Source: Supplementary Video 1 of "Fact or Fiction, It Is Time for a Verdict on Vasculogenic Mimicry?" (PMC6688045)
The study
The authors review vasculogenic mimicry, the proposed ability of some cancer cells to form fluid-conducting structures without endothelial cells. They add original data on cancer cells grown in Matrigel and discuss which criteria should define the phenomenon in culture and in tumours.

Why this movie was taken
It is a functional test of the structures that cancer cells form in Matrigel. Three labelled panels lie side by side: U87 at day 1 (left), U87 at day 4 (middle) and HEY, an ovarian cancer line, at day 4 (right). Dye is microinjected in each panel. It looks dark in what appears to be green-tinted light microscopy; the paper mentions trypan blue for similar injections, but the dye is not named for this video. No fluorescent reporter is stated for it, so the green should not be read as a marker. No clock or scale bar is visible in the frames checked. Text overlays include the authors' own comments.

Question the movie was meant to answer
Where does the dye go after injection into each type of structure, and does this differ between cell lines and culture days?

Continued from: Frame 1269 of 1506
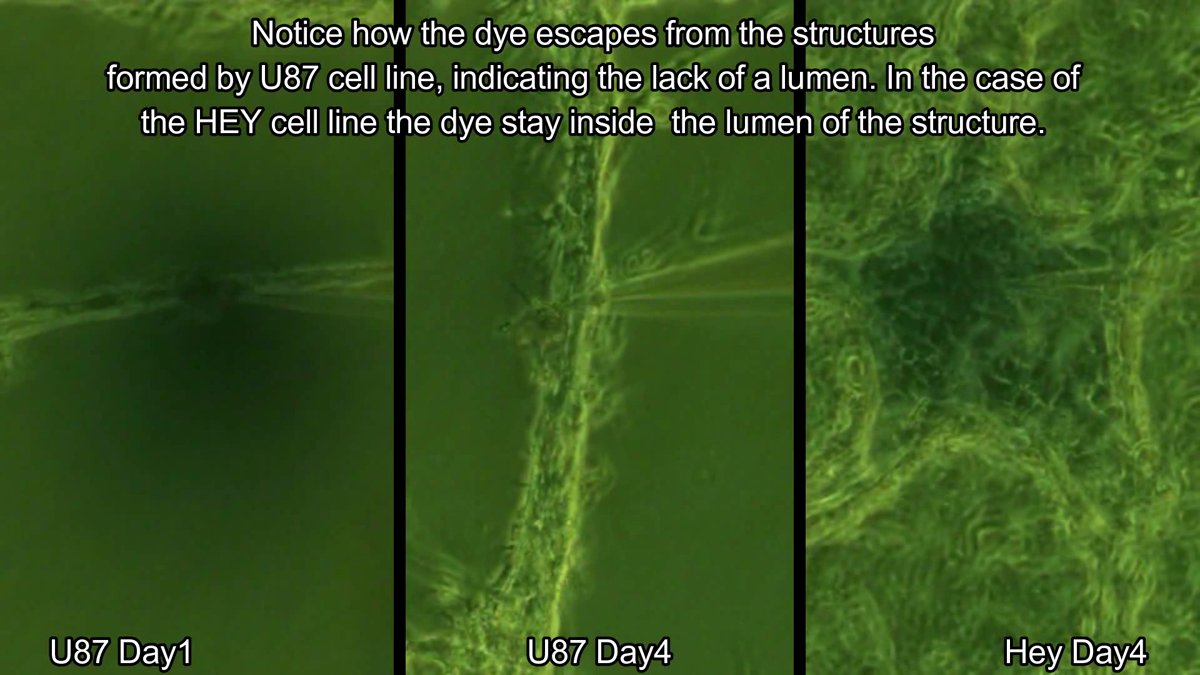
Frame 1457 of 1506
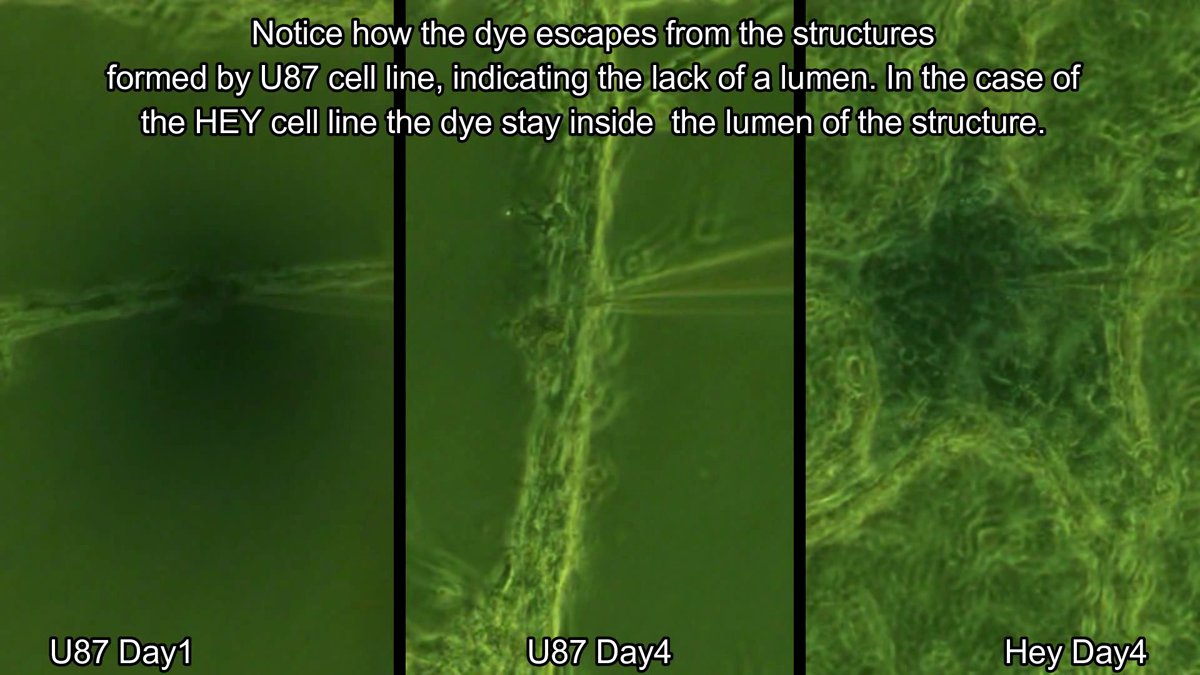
The HEY cells keep filling with dye, and they are now the main source of new information. Their stained area grows by several percent and its core darkens slightly, yet the cell layer beyond the lower ridge stays clear. Slow delivery into a bounded, connected space fits this better than a static deposit. Earlier work on the same line described lumens inside tube-like ridges around cell clusters (PMC5539303). Here the dye lies between the ridges, so either these ridges are walls of a wide space or the tip entered the cluster.

Beside the day 4 U87 column, a brief darkening early in the interval affects the whole recording and comes with a focus change, so it is not a new leak. The remaining dye shadow hardly changes, and the recording later stops moving. The pipette's fine tip still seems to reach across the column toward the clump of cells at the earlier exit. If so, dye was probably released at or near the far surface, which weakens this injection as a test for a lumen.

The day 1 U87 recording stays held on one picture, so its unchanged cloud says nothing about retention. Whether the HEY space is a cell-lined lumen remains untested.

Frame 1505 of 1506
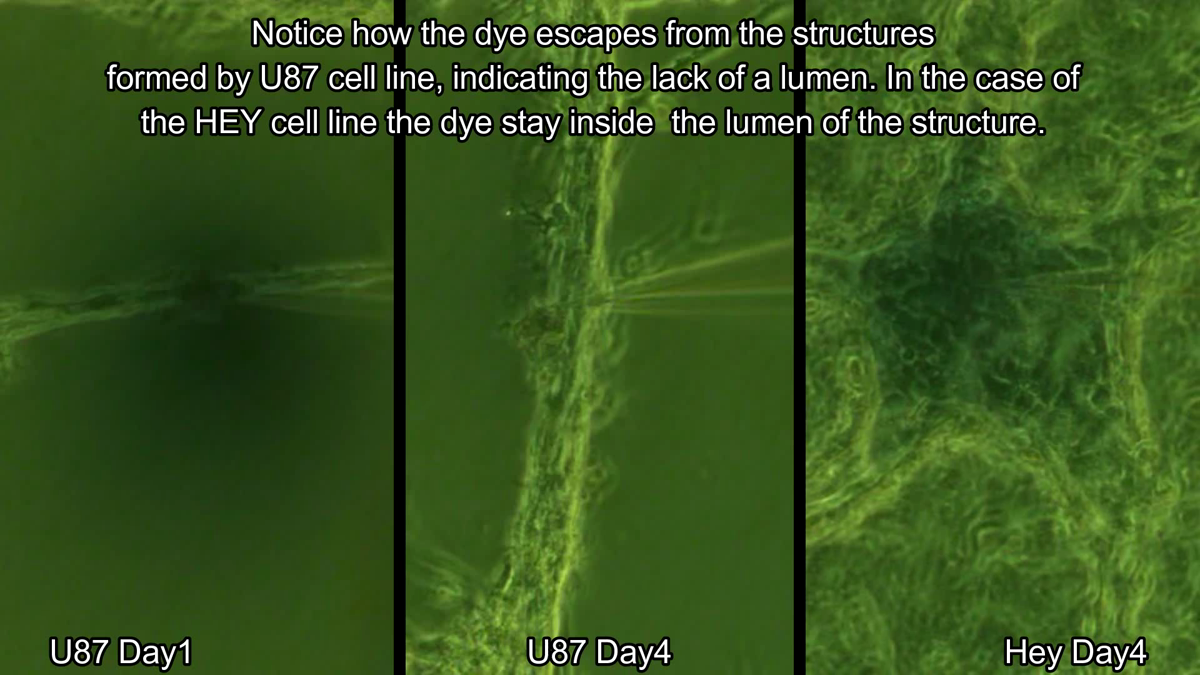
The HEY cells end the movie with dye filling most of the space between their ridges, still creeping very slightly. Since the patch first formed, its stained area has roughly tripled and its core has darkened. Even so, the dye falls to background within a narrow band near the lower and side ridges. That strengthens the idea that the ridges border the dyed space rather than act as its channels, with cells or matrix blocking escape there. The slow, growing fill is probably fed by the pipette and needs a connected space, but not necessarily a cell-lined tube.

Both U87 recordings are held pictures here, so they show only the end state: a day 1 cloud spanning the strand with blurred edges, and a thin leftover shadow beside the day 4 column.

The movie therefore shows a difference in confinement, but not why it arises. HEY differs from U87 in cell line and packing, and tip depth and dose may differ too. A cell-lined lumen that carries fluid to a distant site remains undemonstrated.

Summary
Cancer cells on Matrigel can form vessel-like patterns without being hollow, so the injected dye tests whether a pattern holds or carries fluid. At frame 1, the U87 cells form a slender day 1 strand and a broader day 4 column, while HEY cells form a dense sheet with thick ridges. By frame 93, both U87 structures let dye escape sideways, fast under pressure and then slowly, probably by diffusion. By frame 149, dye fills a lobed, cell-bounded patch between the HEY ridges.

By frame 325, the day 4 U87 cloud is thinning as it broadens. The column releases a second dose from about frame 508, which adds to the old shadow and then disperses to a pale remnant. The day 1 strand leaks a second pulse between about frames 720 and 775, and its cloud keeps spreading. The HEY patch does not stand still: from frame 149 to 1505 its stained area roughly triples and its core darkens, yet it stops at the ridges. The day 1 recording is held on one picture from about frame 1249 and the day 4 U87 recording from about 1420. No structure visibly carries dye lengthwise.

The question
The movie answers the question partly. Dye leaves both U87 structures for the surroundings, at day 1 (frames 93, 325 and 893) and day 4 (frames 93, 325 and 517 to 705), with no streak along either. HEY cells at day 4 let it spread slowly within a space bounded by ridges (frames 149 to 1505), while the cells beyond the lower ridge stay clear. The cell lines therefore differ in confinement at day 4, while U87 leaks on both days; HEY at day 1 is not shown. Spreading rates should not be compared closely, because the panels run for different lengths and dose is unknown.

The authors infer no lumen in U87 and a lumen in HEY. The U87 leaks fit that, but a missed or pierced cavity could also leak. HEY filling shows a connected, bounded space, but not a cell-lined lumen or conduction to a distant site. Earlier tests on HEY cultures reported trypan blue conduction at day 4, and imaging of SKOV3 and HEY cultures showed lumens in some raised structures (PMC5539303).

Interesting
First, the HEY ridges border the dyed space rather than carry dye (frames 149 to 1505), and dye falls to background near the lower and side ridges. They could be walls of a broad cavity, or cords around a packed cell cluster. I am confident of the position but unsure of the meaning. Confocal sections with actin and laminin staining could separate these.

Second, the HEY patch grows and darkens together (frames 149 to 1505), so the pipette probably keeps feeding gaps between cells or a cavity. Cell outlines stay visible, without obvious densely stained cell bodies, though uptake or matrix binding could hold some dye. Confidence is moderate for feeding and low for the compartment. Fluorescent dextrans of several sizes, with the pipette withdrawn midway, and a viability stain if the cells are alive, would test this.

Third, dye leaves the day 4 U87 column opposite the pipette, near the same site (frames 93 and 517 to 705). This could mark a weak spot in cell packing, but the fine tip seems to reach across the column from the start, so release at the far surface is at least as likely. Confidence is low. Repeated injections at imaged depths, with junction staining, would test it.

